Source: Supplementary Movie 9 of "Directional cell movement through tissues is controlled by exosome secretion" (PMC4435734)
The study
The authors use human HT1080 fibrosarcoma cells to ask whether secretion from late endosomes, including release of small vesicles called exosomes, plays a part in cell movement, protrusions and adhesions. Rab27a, which controls docking of multivesicular late endosomes at the plasma membrane, is knocked down with shRNA.

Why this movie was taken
To compare adhesion dynamics in living, actively spreading cells. Left panel (Sc): scrambled-shRNA control. Right panel (KD1): Rab27a knockdown. Both express GFP-paxillin, which marks adhesions. Intensity is shown as a heat map. Cells were plated on glass-bottom dishes coated with 1 µg/ml fibronectin, left to adhere for 1 h, and imaged by confocal microscopy (63x oil objective, 37 °C) every 30 s for 45 min; this clip is a magnified excerpt with a printed clock from -1 to 16 min. In the matching figure, 0 min is the start of formation of the example adhesion. White arrows mark example adhesions; yellow arrows mark peak intensity. No scale bar is visible in the frames seen.

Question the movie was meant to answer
Do the formation and disappearance of paxillin-marked adhesions differ between control and Rab27a-knockdown cells, and if so, how?

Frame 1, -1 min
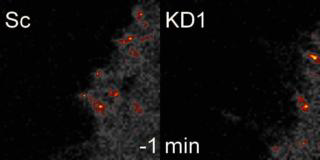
Each HT1080 cell holds onto fibronectin through integrins, whose tails recruit talin, paxillin and kinases, linking the matrix to actin. At a spreading edge, small nascent adhesions form beneath new protrusions; some then grow under actomyosin tension and others disassemble, freeing the membrane to advance. GFP-paxillin reports this cycle: a spot brightens as paxillin accumulates and dims as the adhesion comes apart. Rab27a docks multivesicular endosomes at the plasma membrane, so its loss should cut exosome release. Exosomes can carry fibronectin and integrin ligands, so the experiment probes whether this secretion helps adhesions assemble or persist, even on a surface already coated with fibronectin.

One minute before the example adhesions begin, both cells are already attached. The control cell has roughly eight paxillin clusters at and just behind its irregular margin, a mix of small spots and elongated patches over diffuse cytoplasmic paxillin, which suggests different stages of maturation. The knockdown cell also builds adhesions, including one of the most intense in view, so Rab27a loss does not abolish paxillin recruitment. Fewer lie in view, but less of that cell is in the field, so counts cannot be compared. A faint paxillin wisp ahead of its edge is probably a thin protrusion. Turnover cannot be judged from one frame.

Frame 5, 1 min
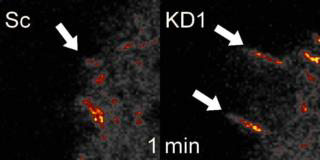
Both cells are now pushing out new membrane and anchoring it, and this first step is at least as quick in the knockdown cell as in its control, so Rab27a loss has not blocked it. In the knockdown cell, the wisp ahead of the edge was indeed a forerunner. Paxillin built up along it into a narrow adhesion within about a minute, and a second streak followed roughly half a minute later. Faint cytoplasmic paxillin then filled the gap between them, so a thin lamella is probably spreading between two adhesive ribs. Their elongated shape, pointing back into the cell, suggests assembly along actin bundles that template paxillin recruitment, though actin is not labelled.

The control cell also sent out a faint process and filled the notch behind it, but its arrowed adhesion is still a small, weak patch. An older cluster nearby has strengthened, while the uppermost marginal spot has faded as the edge moved past it. Whether the fast knockdown adhesions last is still open; brightness between cells also depends on GFP-paxillin expression.

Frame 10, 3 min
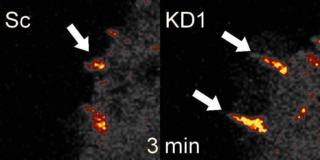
Adhesions in both cells are now being reinforced, but on different schedules. In the knockdown cell, both arrowed adhesions gain paxillin almost steadily, thickening most at the end facing the cell body. In other cells, actomyosin pull stretches talin and recruits vinculin, so tension is probably driving this growth. The lamella I described as spreading between them did not hold: it drew back into a concave edge strung between the two ribs, as expected for contractile membrane between firm anchors, with only a faint veil returning by 3 min. An older adhesion deeper in that cell dims, so disassembly also occurs without Rab27a.

The control adhesion hesitated, fading and recovering for over a minute before strengthening quickly near 3 min. Its neighbour peaked around 2 min and is now nearly gone, while the large older cluster persists. One site thus stabilises as the adjacent one comes apart, perhaps reflecting shifting load. Lifetimes of the arrowed adhesions remain unknown.

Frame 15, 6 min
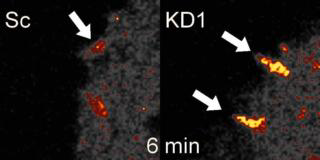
The control adhesion has passed its brightest point and dropped sharply, while both knockdown adhesions stay large and have no marked peak yet. The control site did not stabilise as I suggested: it lost most of its gain soon after 3 min, recovered unevenly, peaked between 5 and 6 min, then dimmed within about 30 s. Such swings suggest that paxillin recruitment and release are nearly balanced, perhaps because tension never settles there. The large older control cluster also lost its intense core after about 4 min, leaving a weaker elongated streak. These control clusters shift together, so this is not independent adhesion sliding.

The two knockdown adhesions now behave differently. The upper broadens and roughly doubles its displayed paxillin since 3 min, so it is still assembling. The lower has stopped gaining visibly: it holds near the level reached by 3 min, with a brief high at 5 min, and its cell-body end begins to dim while its front stays strong, perhaps early local disassembly. Cytoplasm has refilled much of the bay between them. Paxillin may keep accumulating for longer without Rab27a, but the top of the heat-map scale can hide changes and these are single examples.

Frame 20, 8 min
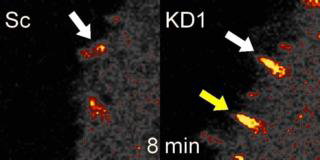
The lower knockdown adhesion reaches its marked peak at 8 min, about three minutes after the control one, but it arrives there along a plateau rather than by visible growth. Its displayed paxillin has stayed roughly level since about 3 min, packing into a compact front while its cell-body end stays ragged and weaker. The inner loss I read as early disassembly is therefore more likely redistribution within a mature site whose supply and loss nearly balance, although saturation of the heat map could hide a slow gain. The upper adhesion also shifts its strongest signal forward and has no marked peak yet. Exploration continues around these anchors: the bay's edge withdraws and partly refills, with a weak paxillin spot flickering on it. Beyond the lower adhesion, a spot brightens and within about 30 s becomes a faint streak whose fate is open.

The control adhesion recovers after its sharp post-peak drop. It regains a little over half of its peak signal, adds a patch toward the edge, and by about 8 min covers a larger area than at its peak. The older cluster fades, then brightens at its outer end. Paxillin is probably still exchanging and reassembling there, so the control peak is not the start of a simple decline.

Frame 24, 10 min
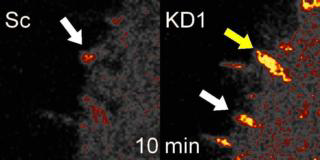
The two knockdown adhesions now part ways: the lower comes apart while the upper grows to its marked peak at 10 min, about five minutes later than the control one. The lower steadily shortens and loses roughly half its displayed paxillin from 8 min, so its disassembly machinery still works without Rab27a. The upper lengthens at both ends, thickening most in its front half and drawing out a narrow tail toward the cell body, probably under continued actomyosin pull. Diffuse signal also rises in this cell, so focus may exaggerate that peak, but it cannot explain the lower adhesion's loss.

The knockdown cell also keeps starting new contacts: a thin process emerges beside the upper adhesion and gathers a paxillin streak within about 1.5 min. The faint streak below the lower adhesion regains paxillin and persists as a new contact.

In the control cell, sustained loss now begins. The arrowed adhesion dims at about 9 min and splits into two patches; the inner one disappears, leaving the outer at the edge. The older cluster fades to a weak streak as a faint new process appears nearby.

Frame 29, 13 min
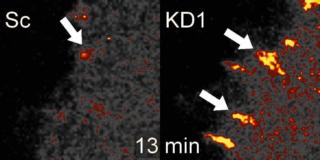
The control cell is advancing past its weakening contacts, while the knockdown cell keeps strong ones at its edge even as its largest adhesion shrinks. After its 10 min peak, the upper knockdown adhesion loses paxillin from the cell-body end, becoming ragged and shorter while its front stays broad and intense. Contacts there are probably releasing unevenly as local tension or signalling changes. The lower adhesion's loss pauses: it is thin and uneven but keeps about the same paxillin from 10 to 13 min, so its disassembly is not continuous. Below it, the faint streak matures into a robust, elongated adhesion by about 12 min, and a small contact behind the upper one consolidates.

In the control cell, the arrowed adhesion's inner patch returns briefly and fades again, leaving a weak spot. The faint process broadens into a lamella carrying only dim paxillin spots, with most of the advance complete by about 12 min. Membrane also fills in above the arrowed site, where a new small contact forms. Here, protrusion does not require large, paxillin-rich adhesions.

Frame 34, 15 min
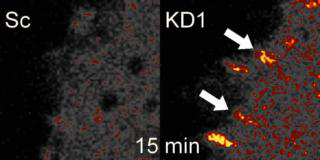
The control cell finishes dismantling its arrowed adhesion and spreads over the site, while both arrowed knockdown adhesions are still coming apart. The control spot breaks into two faint patches, then merges into diffuse cytoplasmic paxillin soon after 14 min, when its arrow is removed. New lamella then fills the neighbouring notch without gathering strong paxillin clusters. Round, paxillin-poor areas that persist behind this edge are probably vacuoles or macropinosomes.

In the knockdown cell, the upper adhesion fragments and shrinks to a small front remnant. The lower one's loss resumes and it fades to a thin streak by 15 min. The small contact behind the upper one weakens too, so several contacts are being released together. The unmarked adhesion below stays strong, so this is not cell-wide bleaching or focus loss. Membrane between the ribs withdraws, then returns as a faint veil by 15 min.

The control site took over eight minutes to vanish after its peak, though it partly recovered before its sustained loss began at about 9 min. These examples therefore do not show clearly slower disassembly without Rab27a. Their clearer difference is the later marked peak and the longer time spent rich in paxillin.

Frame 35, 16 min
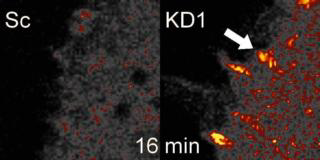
The lower arrowed adhesion in the knockdown cell now finishes coming apart, about eight minutes after its peak: it breaks into a chain of weak paxillin fragments and its arrow is removed. The upper one, which started slightly later, is still arrowed with a compact front and short inner pieces. Diffuse signal and small spots have risen across this cell, so a focus shift may explain that site's slight brightening. The neighbouring streak gains more paxillin and a thin process extends beyond it, while a faint veil spreads far out from the bay, probably thin lamella not yet anchored.

The control cell keeps its broad, weakly adhesive edge, with only two small paxillin spots regathering on its upper protrusion.

By the end, the control example has lasted about 14 min and the lower knockdown one nearly 16. The upper has lasted about 15 min and is unfinished. Loss after the peak was no slower in the lower knockdown adhesion than in the control, so its roughly three-minute later peak accounts for its modestly longer life. In HT1080 cells, fibronectin has been reported as an exosome cargo that drives nascent adhesion formation (PMC12803517). Rab27a-dependent secretion may therefore help adhesions reach their peak and move on promptly, but three examples, without exosomes visible, cannot establish that.

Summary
HT1080 cells grip fibronectin through integrin adhesions, where GFP-paxillin gathers during assembly and leaves during disassembly. In other cells, actomyosin tension helps these sites mature. Both cells were already attached at -1 min. By 1 min the knockdown cell had built two elongated adhesions, probably along actin bundles, and by 3 min both were strong. The control adhesion gained and lost paxillin unevenly, peaked between 5 and 6 min, dropped, partly recovered until about 8 min, then split into patches and dispersed soon after 14 min. The control edge meanwhile spread past it with only weak paxillin clusters. In the knockdown cell, the lower adhesion held a plateau from about 3 min, had its marked peak at 8 min and fragmented by 16 min; the upper kept growing to 10 min, shrank, and still remained at 16 min. New contacts formed between and below them, so the knockdown cell kept strong edge adhesions while older ones came apart. Membrane between its anchors repeatedly withdrew and refilled.

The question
Partly. Paxillin adhesions form and disassemble in both cells, but the knockdown examples peak later and stay paxillin-rich for longer. From first arrow to marked peak takes about 8.5 and 9.5 min, against 5.5 min in the control. Initial paxillin gain is not visibly slower: both knockdown adhesions are already large at 3 min, and the lower then stays level, so late peaking need not mean steady growth. Whole lifetimes differ less: about 14 min in the control, nearly 16 in the lower knockdown adhesion, and 15 so far in the upper. Loss after the peak takes about eight minutes in both the control and lower knockdown adhesions, so slower disassembly is not shown. The 3, 8, 13 and 16 min frames show this best. One cell per condition, three arrowed adhesions, heat-map saturation, rising diffuse signal and unknown expression levels prevent firm rates, and no exosomes are visible to establish the cause.

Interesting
First, the control edge advances, mostly between about 10 and 12 min with later local filling, with few strong paxillin clusters. Small nascent contacts may suffice, or its adhesions may lie below detection. The advance is clear; the explanation is uncertain. TIRF imaging of paxillin with active β1 integrin would test it.

Second, membrane between the knockdown adhesions repeatedly withdraws and refills, as a concave edge at 3 min and a faint veil at 16 min. Lamella there may be poorly anchored without secreted adhesive cargo; fibronectin is one exosome cargo reported to stabilise lamellipodia in HT1080 cells (PMC12803517). I am fairly sure of the cycling, but not of its link to Rab27a. Kymographs of many cells, with Rab27a rescue or added purified exosomes, would test this.

Third, the upper knockdown adhesion loses paxillin first from its cell-body end after 10 min, while its front persists. Local tension or microtubule-driven release could explain this. I am moderately sure of the pattern in this one adhesion. Traction microscopy, microtubule imaging and paxillin FRAP at both ends could distinguish these.

